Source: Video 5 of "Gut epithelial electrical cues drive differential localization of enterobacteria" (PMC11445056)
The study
The authors measure electrical currents and potentials in rodent gut epithelium, and test in vitro how bacteria behave in a small direct-current electric field, and whether this could matter for where bacteria settle in the gut.

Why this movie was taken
It tests another gut commensal, Bacillus subtilis, in the same assay used for E. coli and Salmonella. Bacteria are in motility buffer in a sealed glass-bottom microfluidic channel about 120 µm high. The image is a single grey panel that looks like differential interference contrast (40x oil objective); there is no fluorescent marker. Frames are 1 s apart; the clock (min:s) runs from 00:00 to 02:00. The first frame carries no field label; the last shows "+ ----> -", meaning anode left, cathode right. The usual field strength was 2 V/cm. No scale bar is visible in these frames.

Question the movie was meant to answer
Does an applied electric field change how B. subtilis cells move, in direction or speed, and if so how?

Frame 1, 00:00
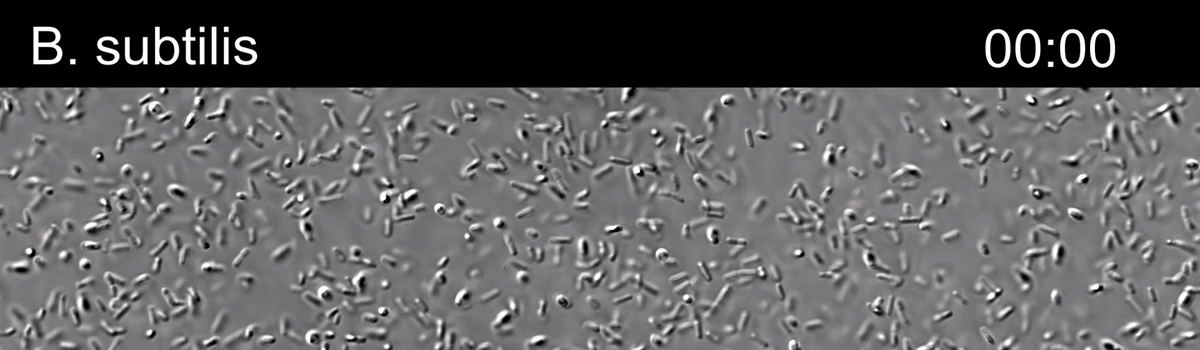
These are Bacillus subtilis cells, Gram-positive rods suspended in motility buffer in a shallow, sealed channel. In this species, swimming is normally driven by many flagella along the cell body, turned by proton-powered motors. The flagella bundle for straight runs, and the chemotaxis system alters motor rotation to produce tumbles and new headings. Flagella are too thin to see here, so motility must be judged from how the cell bodies move.

The cell wall, rich in teichoic acids, carries net negative charge. A field could therefore pull the cells toward the anode by electrophoresis, while electroosmotic flow along charged glass would probably carry fluid toward the cathode near the walls. A field might also bias swimming itself, by orienting the cell and its flagella or changing motor behaviour. Drift shared by all cells would favour passive transport; turning and directed runs would favour active steering.

No field is labelled yet, and the population looks disordered: rods point in many directions with no obvious common axis. Some are blurred above or below focus, and compact, high-contrast bodies are probably rods tilted or standing on end, though spores cannot be excluded. A few rods joined end to end are probably unseparated daughters. One frame cannot show which cells are swimming.

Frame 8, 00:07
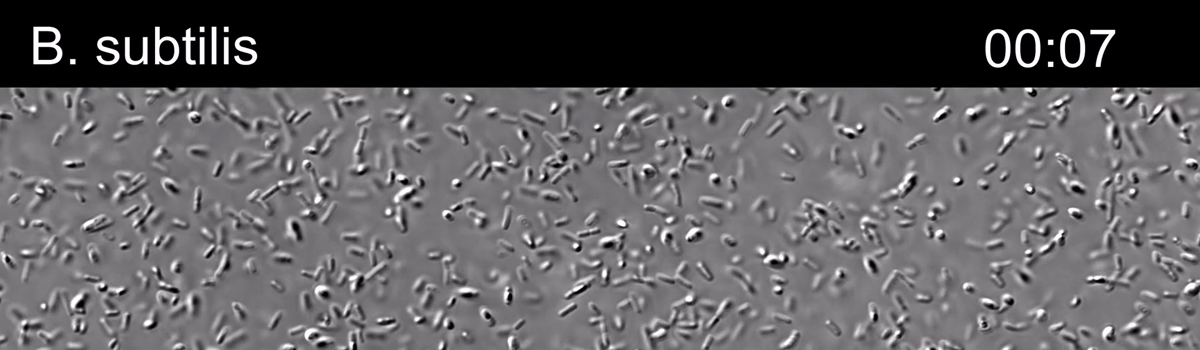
With no field label yet, the suspension behaves as a mixed population with no shared travel along the future field axis. Several rods hold position for the full seven seconds and are probably stuck to the glass; they also show that the stage is steady. One compact cell stays nearly in place while changing from rounded to elongated and back, as expected if it is attached near one pole and pivots, whether by flagellar rotation or thermal wobble. This supports reading many compact bodies as tilted rods rather than spores.

Most free cells jiggle and turn close to where they were, shifting by roughly a quarter of a body length each second in random directions, and the spread grows with time about as diffusion would make it. The majority are therefore probably not swimming, whether their motors are idle or their flagella lost. Tilting quickly changes their outlines, so a crowd can look replaced when it has only jiggled. Some cells do leave the focal plane or cannot be linked, and a minority of fast swimmers could be among them, because 1-s sampling cannot follow runs and tumbles. The lack of drift along the axis makes this a useful baseline.

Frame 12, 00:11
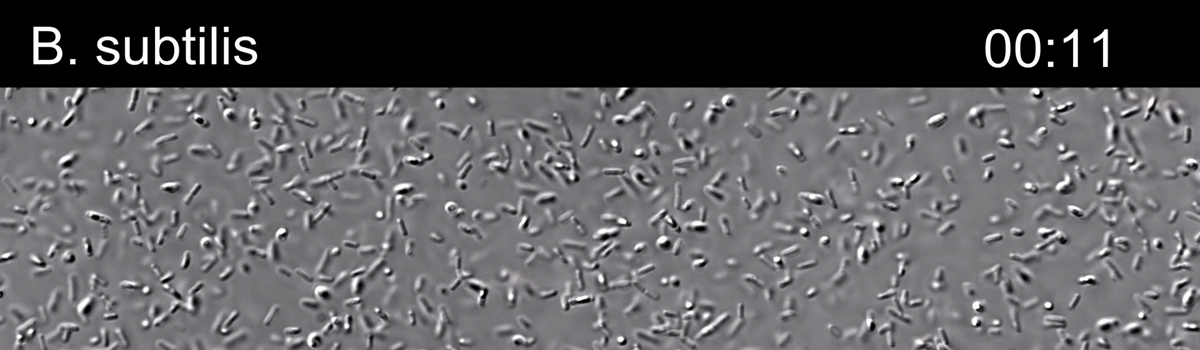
The population remains in its unlabelled baseline state, with free cells jiggling about their places and no shared heading or drift along the future field axis. Several attached rods, including a faint, slightly defocused one, keep their places for all four seconds, so the changes around them come from free cells rather than stage movement.

Some cells turn without travelling: one compact body stays beside the same faint rod while its outline switches between round and elongated. It is probably tethered near one pole and tilting, but thermal wobble and flagellar torque still cannot be separated at one frame per second. Nearby, a crowded group rearranges and loosens within a few seconds, which suggests that most of its members were neighbours or overlapped in depth rather than firmly stuck together. Diffusion is enough for this: free cells here shift by about a quarter of a body length per second and half a body length in four. Fast swimmers, if present, are a minority and cannot be followed individually.

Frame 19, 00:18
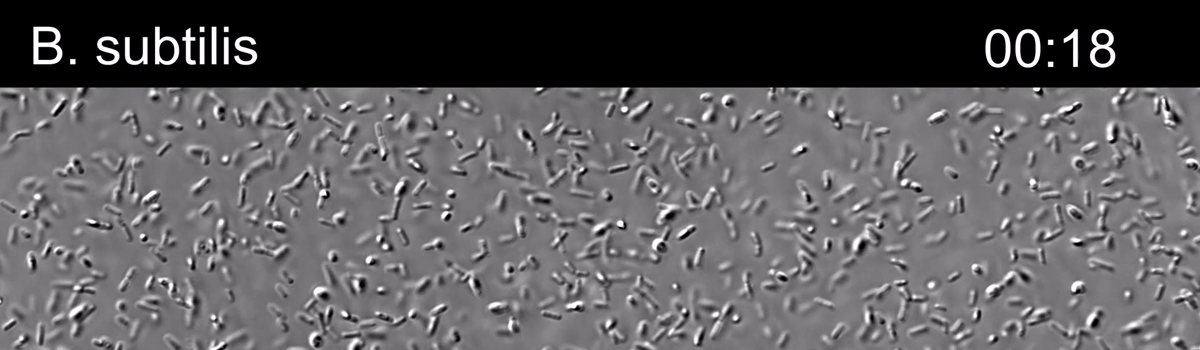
The suspension is still in its baseline state: no field label has appeared, and the free rods wander near their places without a shared heading, alignment or drift.

This interval shows the commonest free cell more clearly. One rod and a nearby compact body can be followed for all seven seconds. Each shifts by only about a body length, while the body changes from rounded to crescent-like to ring-like, as expected if a rod tilts and rolls through the focal plane. That displacement is about what diffusion would give, so they are probably free cells that are not swimming, through idle motors or missing flagella; a slow local flow cannot be excluded from two cells. Attached rods close by keep their positions, so stage movement is not the cause.

These slow cells will be useful once a field is applied: electrophoresis or electroosmosis should carry them too, whereas steering of swimming should affect mainly motile cells.

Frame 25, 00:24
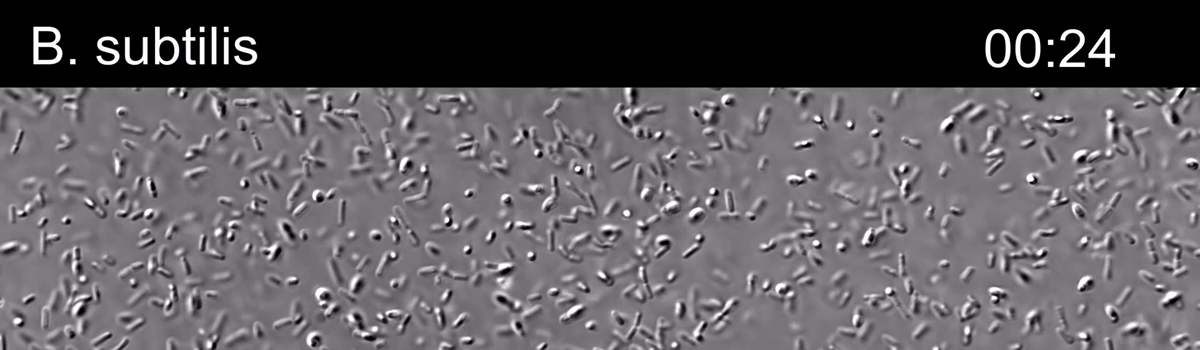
The suspension is still in its unlabelled baseline state: most free rods wander by a fraction of a body length each second, with no common heading, alignment or drift along the future field axis.

One joined pair of rods, with a visible constriction between its halves, stays in nearly the same place throughout. It rocks back and forth, then swings from almost upright to clearly oblique. It is probably an unseparated daughter pair that is not swimming, either loosely attached or diffusing. In other B. subtilis work, the sigma factor SigD switches on genes for both flagella and the wall-cutting enzymes that separate daughters, so linked cells are often non-motile (PMC13277317). That may apply here, but one pair cannot show it, and most single rods around it do not visibly swim either.

A compact body and its rod neighbour also remain side by side for six seconds while the body alternates between rounded and crescent-like outlines. Such persistence makes attachment to the glass at least as plausible as the free, idle state suggested earlier for similar slow cells, so not all of them can be trusted as tracers of passive drift.

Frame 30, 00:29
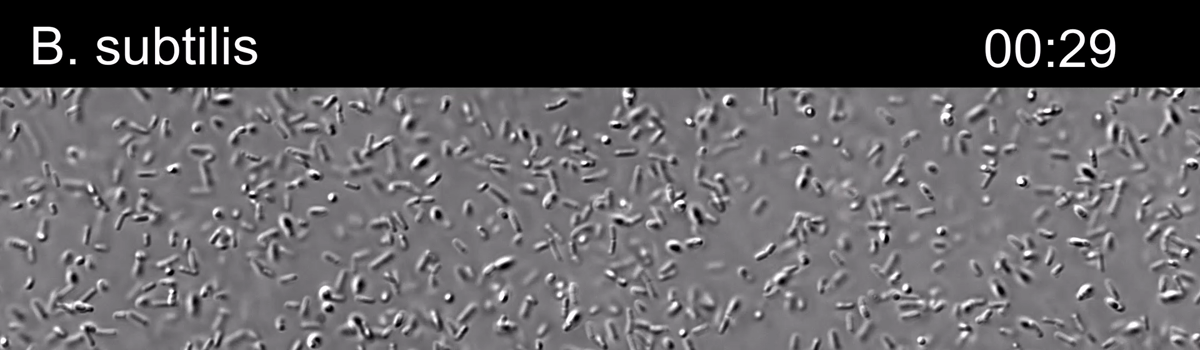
The suspension still has no field label, and most free rods wander near their places without a common heading, so the baseline continues.

The slow cells now give a better test for hidden flow. Near one edge of the field, a compact body and a short chain of rods each shift less than a body length in the same direction. Over the same seconds, another compact body stays fixed, and a nearby pair moves a similar distance in a different direction. A uniform current should carry all free cells alike, so these small moves fit diffusion better, with some cells attached. Averaged over several hundred cells, there is no drift along the future field axis.

That pair, a compact body with a rod beside it, also turns together through roughly a quarter circle. The two are probably unseparated daughters or stuck cells. Thermal rotation could turn a pair this size that far in five seconds, so flagellar torque is not required.

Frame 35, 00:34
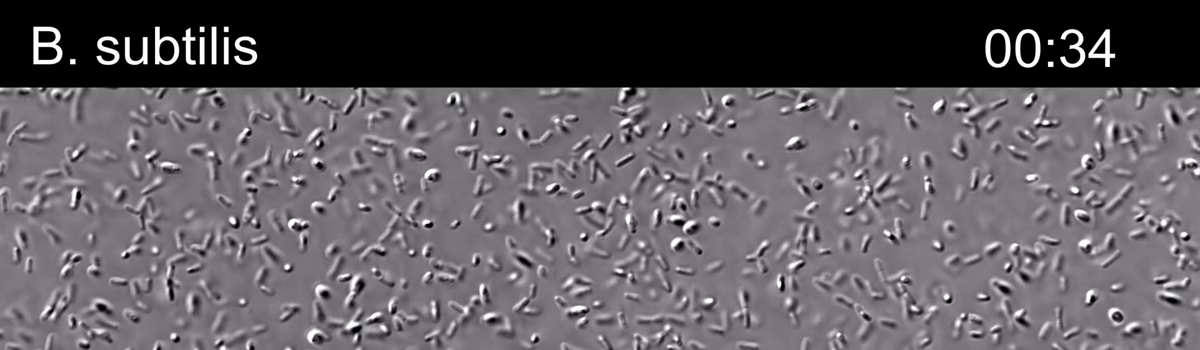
The suspension remains in its unlabelled baseline: most free rods wander near their places, with no common heading or alignment and no drift along the future field axis. The population does slip very slowly across that axis, by about a fiftieth of a body length per second, perhaps a residual flow in the channel.

A long rod pair with a visible constriction, much like the one described at 00:24, shows uneven rotation. It stays within about 20 degrees of upright for four seconds, then swings to clearly oblique in the last second while its centre hardly moves. Thermal turning falls steeply with cell length, so a jump this large would be unusual, though possible, for Brownian motion alone. A knock from a neighbouring cell, flagellar torque or a partly attached pole could contribute.

Nearby, a compact body and a short rod shift together by less than a body length as the body goes from elongated to rounded, consistent with a tilting rod. Several close neighbours keep their positions, so this shift is local.

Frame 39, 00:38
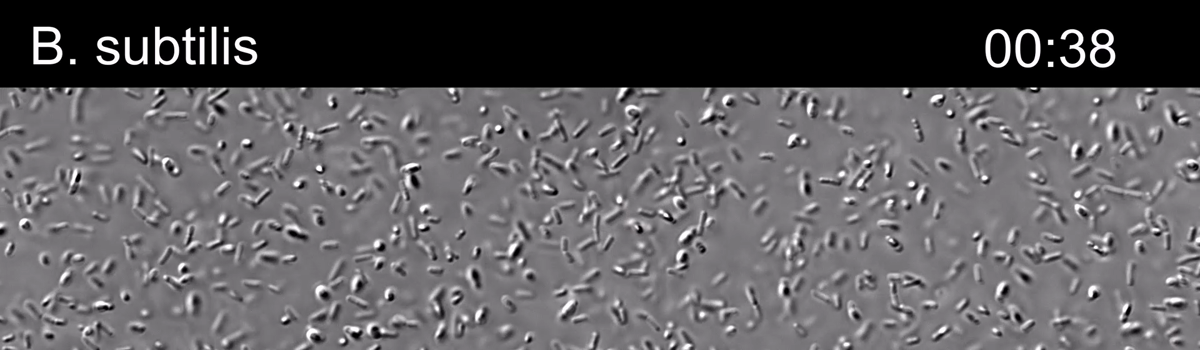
The suspension remains in its unlabelled baseline: most free rods wander near their places, with no shared heading, alignment or drift along the future field axis.

One long chain, probably unseparated daughters joined at a visible constriction, turns about 55–60 degrees in four seconds while its centre shifts by only a fraction of its length. Each second adds roughly 12–18 degrees in the same sense. Single steps of that size could be thermal for a chain this long, but four in the same sense hint at a lasting torque, perhaps from flagella working near the glass; chance or local shear remains possible. If this is the pair noted at 00:34, sustained turning makes a single knock from a neighbour less likely.

The chain sweeps through the future field axis without stopping, so its brief pose along that axis is not field alignment. Several compact bodies around it hold position, while another shifts less than a body length the opposite way, which argues against a uniform current.

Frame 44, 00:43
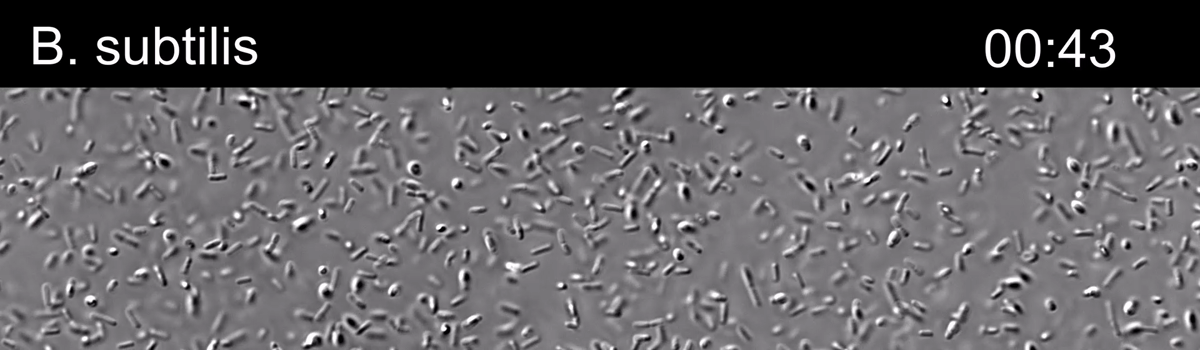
The suspension is still in its unlabelled baseline, with most free rods wandering near their places and no common heading, alignment or drift along the future field axis.

The long chain now reverses. It turns about 50 degrees further over three seconds, then swings back by roughly 35 degrees in two, while its centre hardly moves. This weakens the steady torque suggested at 00:38. Flagellar motors that switch or work intermittently could produce the reversal, but so could thermal rocking, since steps of about 10–25 degrees per second remain plausible for a chain this size. The fixed centre suggests poor propulsion or loose attachment near its middle.

Around it, several compact bodies and a defocused rod keep their places, while one compact body rounds up, elongates again and shifts by less than a body length, as a tilting rod would. The chain's neighbours therefore show no current or shared torque that could explain its turning. Such swings also occur without a labelled field, so reorientation of one cell would be weak evidence for an electrical response.

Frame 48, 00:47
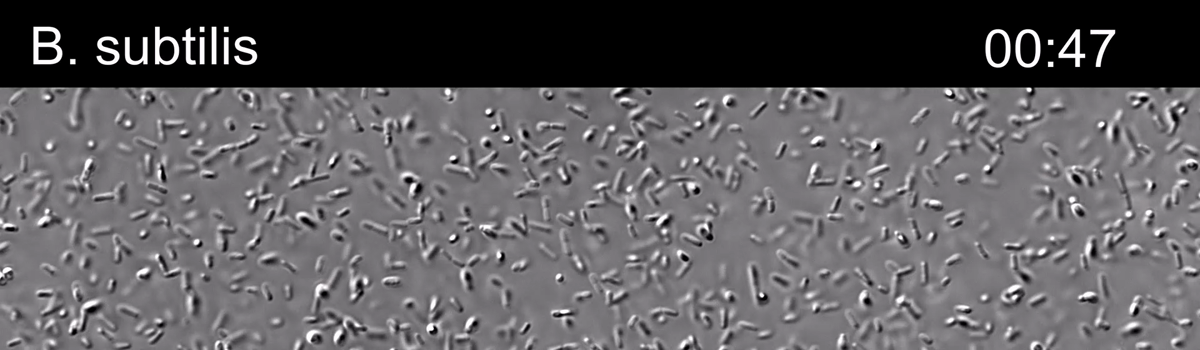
The suspension remains in its unlabelled baseline: most free rods wander near their places, with no shared heading, alignment or drift along the future field axis.

The long chain near the edge of the field keeps pivoting about an almost fixed centre. It turns roughly 20 degrees in one second and 30 in the next, reaching nearly upright, then stalls and drifts back by about 10 degrees. A 50-degree turn in two seconds is large for a free body this long, and surface drag would slow it further. This shifts the balance from purely thermal rocking toward an intermittent torque, perhaps from its own flagella or from contact with the cells crowding around it. Neither can be seen directly, and one chain could still make a rare thermal swing.

Close by, two large compact bodies and a defocused rod stay put while short rods around them jiggle and reorient. The turning is therefore local and not imposed by flow.

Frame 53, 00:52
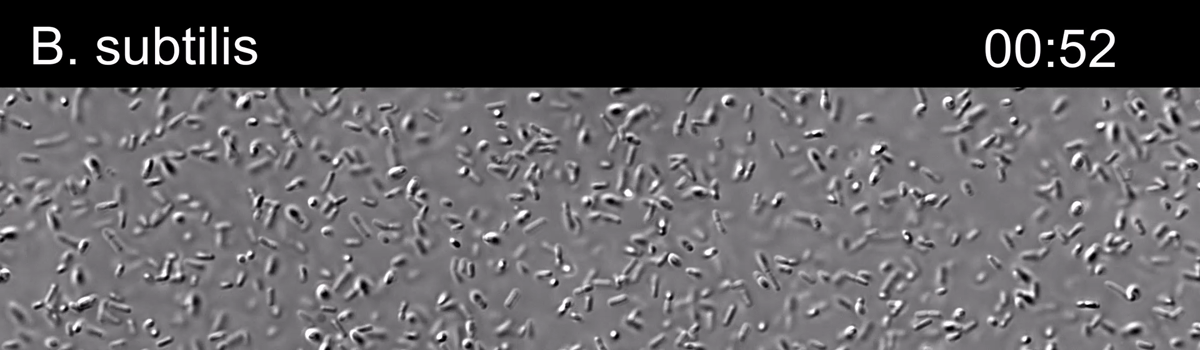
The suspension is still in its unlabelled baseline: most free rods wander near their places, with no shared heading, alignment or drift along the future field axis.

The long chain rocks rather than spins. It falls from nearly upright to within about 25 degrees of the future field axis in three seconds, then swings back by some 40 degrees in two, while its centre barely moves. Since it nearly regains its starting angle, a steady one-way motor torque is unlikely. Short rods lie against or across the chain around its turning point and again at the end, so contact with jiggling neighbours is a plausible contributor, alongside switching flagella and thermal motion. The fixed centre again suggests attachment near the middle.

Close by, one large compact body changes between elongated and rounded without leaving its place, probably a rod tilting about an attached pole. A compact cell and two defocused rods beside it hold still, so neither flow nor stage movement explains the rocking.

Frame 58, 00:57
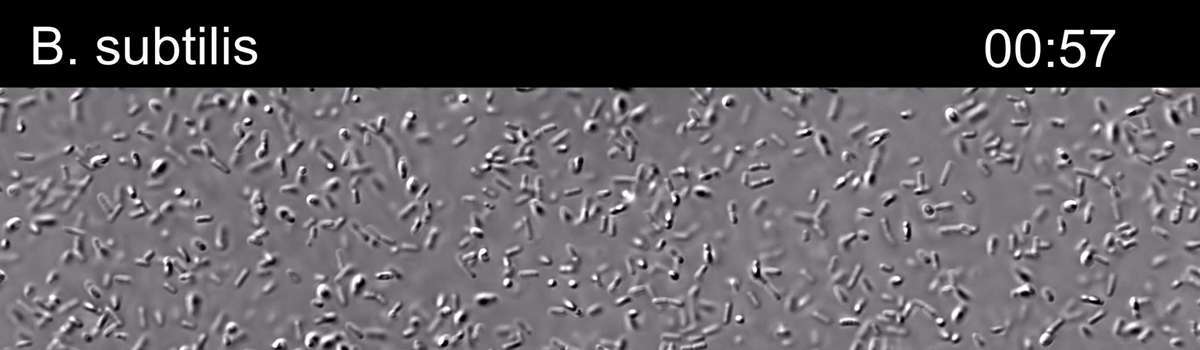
The suspension is still in its unlabelled baseline: most free rods wander near their places, with no shared heading, alignment or drift along the future field axis.

The long chain keeps nearly the same steep angle for two seconds, then can no longer be identified with confidence at 00:55, when short rods form a crooked line across its place. It may have swung, moved off or been obscured. If it left, the attachment near its middle suggested earlier was weak or absent.

Nearby, a compact body seems to open into an oblique rod and then turn upright, moving less than a body length. This again suits a tilting rod better than a spore, although crowding makes the links tentative. One large compact body also shifts by under a body length, while another and several defocused rods stay put, so no common flow is evident.

In the last second, rods beside a fixed, defocused rod form an arc. Such rapid assembly fits free cells meeting by chance better than chain growth.

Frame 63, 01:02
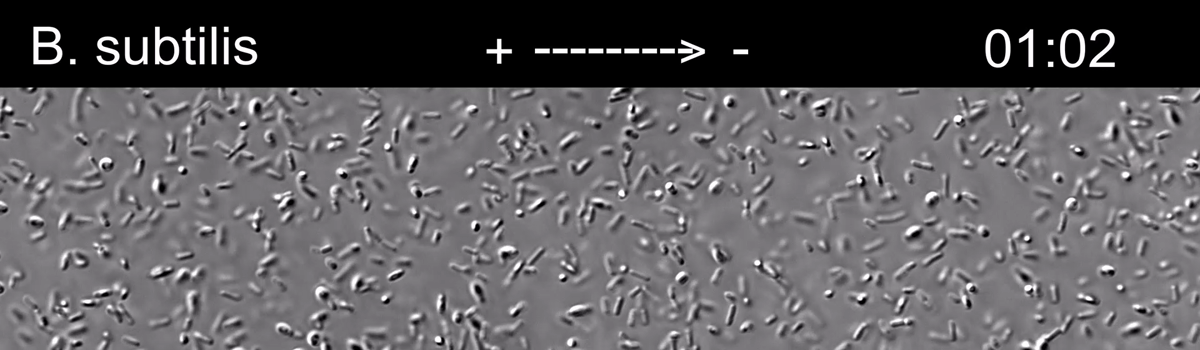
The free cells start to drift together toward the cathode as the field comes on. The label appears at 01:01, and the mean displacement of the free rods leaves zero between 00:58 and 01:00, so the current was probably on a second or two before its label. The shift is only about a thirtieth of a body length per second, far smaller than each cell's own random steps, so it shows only when several hundred cells are averaged; by eye the crowd still looks disordered, with no alignment.

Near the middle of the field, a compact body and two rods meeting at an angle keep their places across the switch, so they are probably attached and the stage is steady. Another rod, seen partly end-on, shifts toward the cathode by less than a body length, starting just before the label. A jointed chain turns closer to the field axis while its centre stays put, within the range of baseline rocking.

So prompt a start suits passive transport, since electrophoresis and electroosmosis should start within a fraction of a second. Electrophoresis of negatively charged cells would go toward the anode, so electroosmotic flow outrunning it is the likelier carrier. A bias in swimming cannot be excluded, but most of these cells do not visibly swim.

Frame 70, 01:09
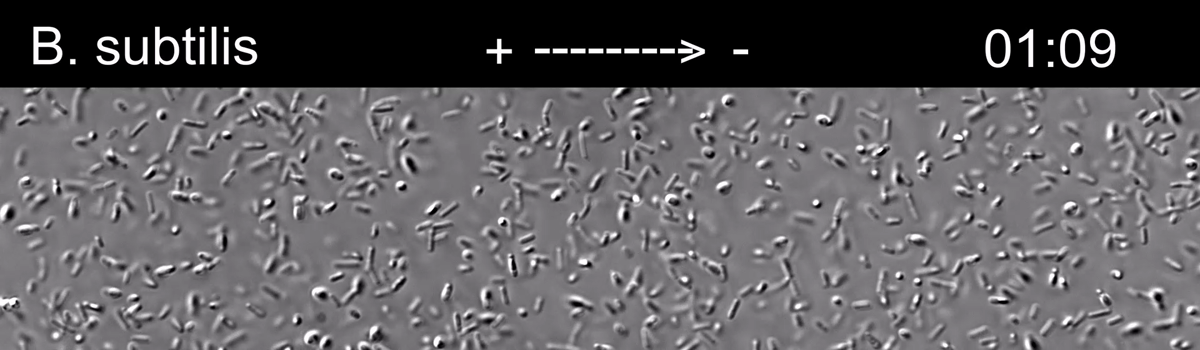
The free cells keep drifting toward the cathode, by about 0.04 body length per second; this is a low estimate, since stuck and mislinked cells dilute it. About 70% of the tracked cells move that way on average, against half before the field. They show no alignment and still jiggle as before, by about a quarter of a body length per second, so the field adds a slow bias without visibly changing how vigorously they move.

Single cells show it poorly. Near the cathode-side edge, one compact body alternates between rounded and elongated, lies somewhat nearer the cathode at 01:06, then returns by 01:08–01:09. It is probably a tethered cell that tilts, and the drift over these seconds is smaller than a cell's random wandering. A nearby rod rocks through oblique poses with little displacement, while a larger compact body and several defocused rods remain fixed, probably on the glass. The drift is thus far slower than the few micrometres per second that either electrophoresis or electroosmosis could give alone, so the two may partly cancel near this plane.

From 01:06, a long rod or chain there stays oblique to the field axis, so any aligning torque is too weak to turn it, or attachment resists it.

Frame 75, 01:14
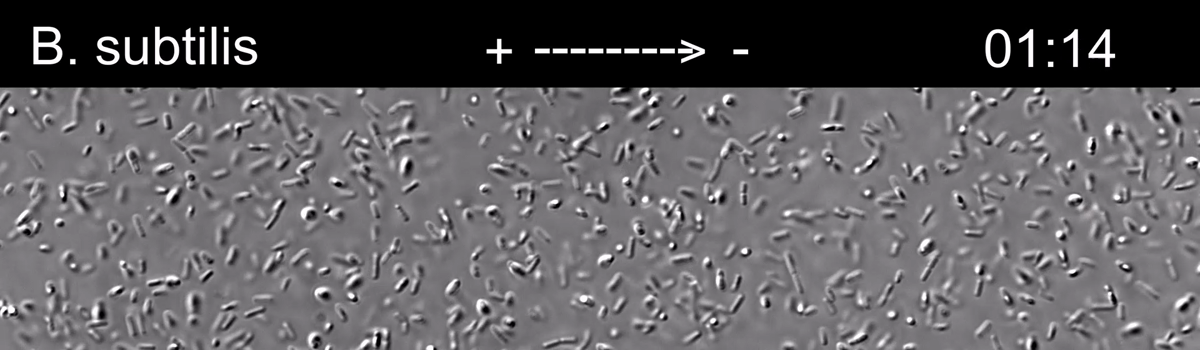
Thirteen seconds after the field label, the free cells are still carried slowly toward the cathode, by about 0.03 body length per second, with no common alignment. Fixed cells among them stay put, so the stage is not moving.

Among slow cells near the cathode-side edge, one compact body goes from rounded to elongated, as a tilting rod would, and moves just under a body length toward the cathode, mostly in the last second. A slightly defocused rod close by probably shifts a similar amount the same way. Both are larger than the mean drift would give in five seconds, so diffusion must have added to it. Weak electroosmotic flow outrunning electrophoresis remains the simplest source of the shared part.

A third rod, if correctly linked, turns through many poses with almost no net displacement and ends nearly perpendicular to the field. It may be tethered, or its diffusion may have cancelled the drift; either way it shows no sign of an aligning torque. Any bias among fast swimmers cannot be judged at 1-s intervals.

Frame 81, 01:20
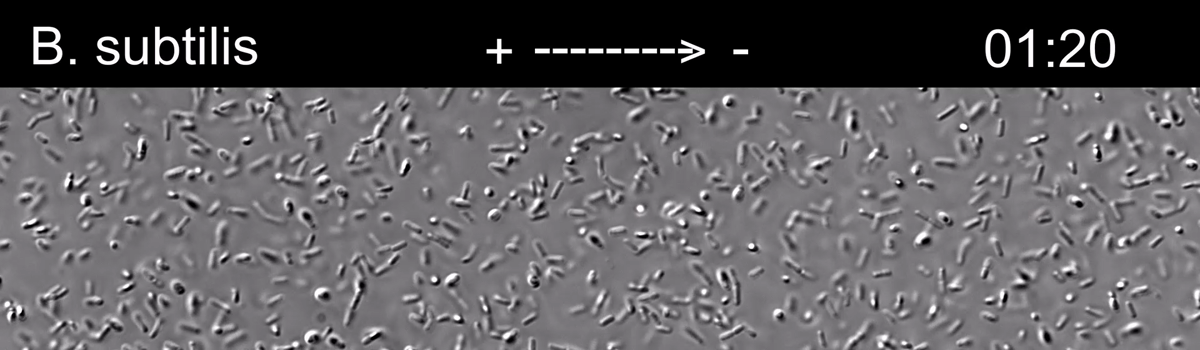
Nineteen seconds after the field label, the free cells as a whole still drift toward the cathode, at about 0.03 body length per second, and still show no alignment. Individual cells do not follow it steadily. One compact body edges toward the cathode until 01:18, then comes partly back, ending less than half a body length from its start. The slow rod beside it does much the same along the field, while its larger net shift, about a body length, runs across it. This is expected: in six seconds the drift adds only about a fifth of a body length, while diffusion adds about half a body length either way. A reversal by one cell therefore does not rule out a steady current.

That rod, if correctly linked, turns from nearly upright to lie along the field at 01:18, then swings oblique again by 01:20, as the chain did at baseline. Two other slow rods end nearly perpendicular to the field, so no strong aligning torque is evident. Larger compact bodies nearby stay fixed, probably on the glass. A bias among any fast swimmers remains untested at this frame rate.

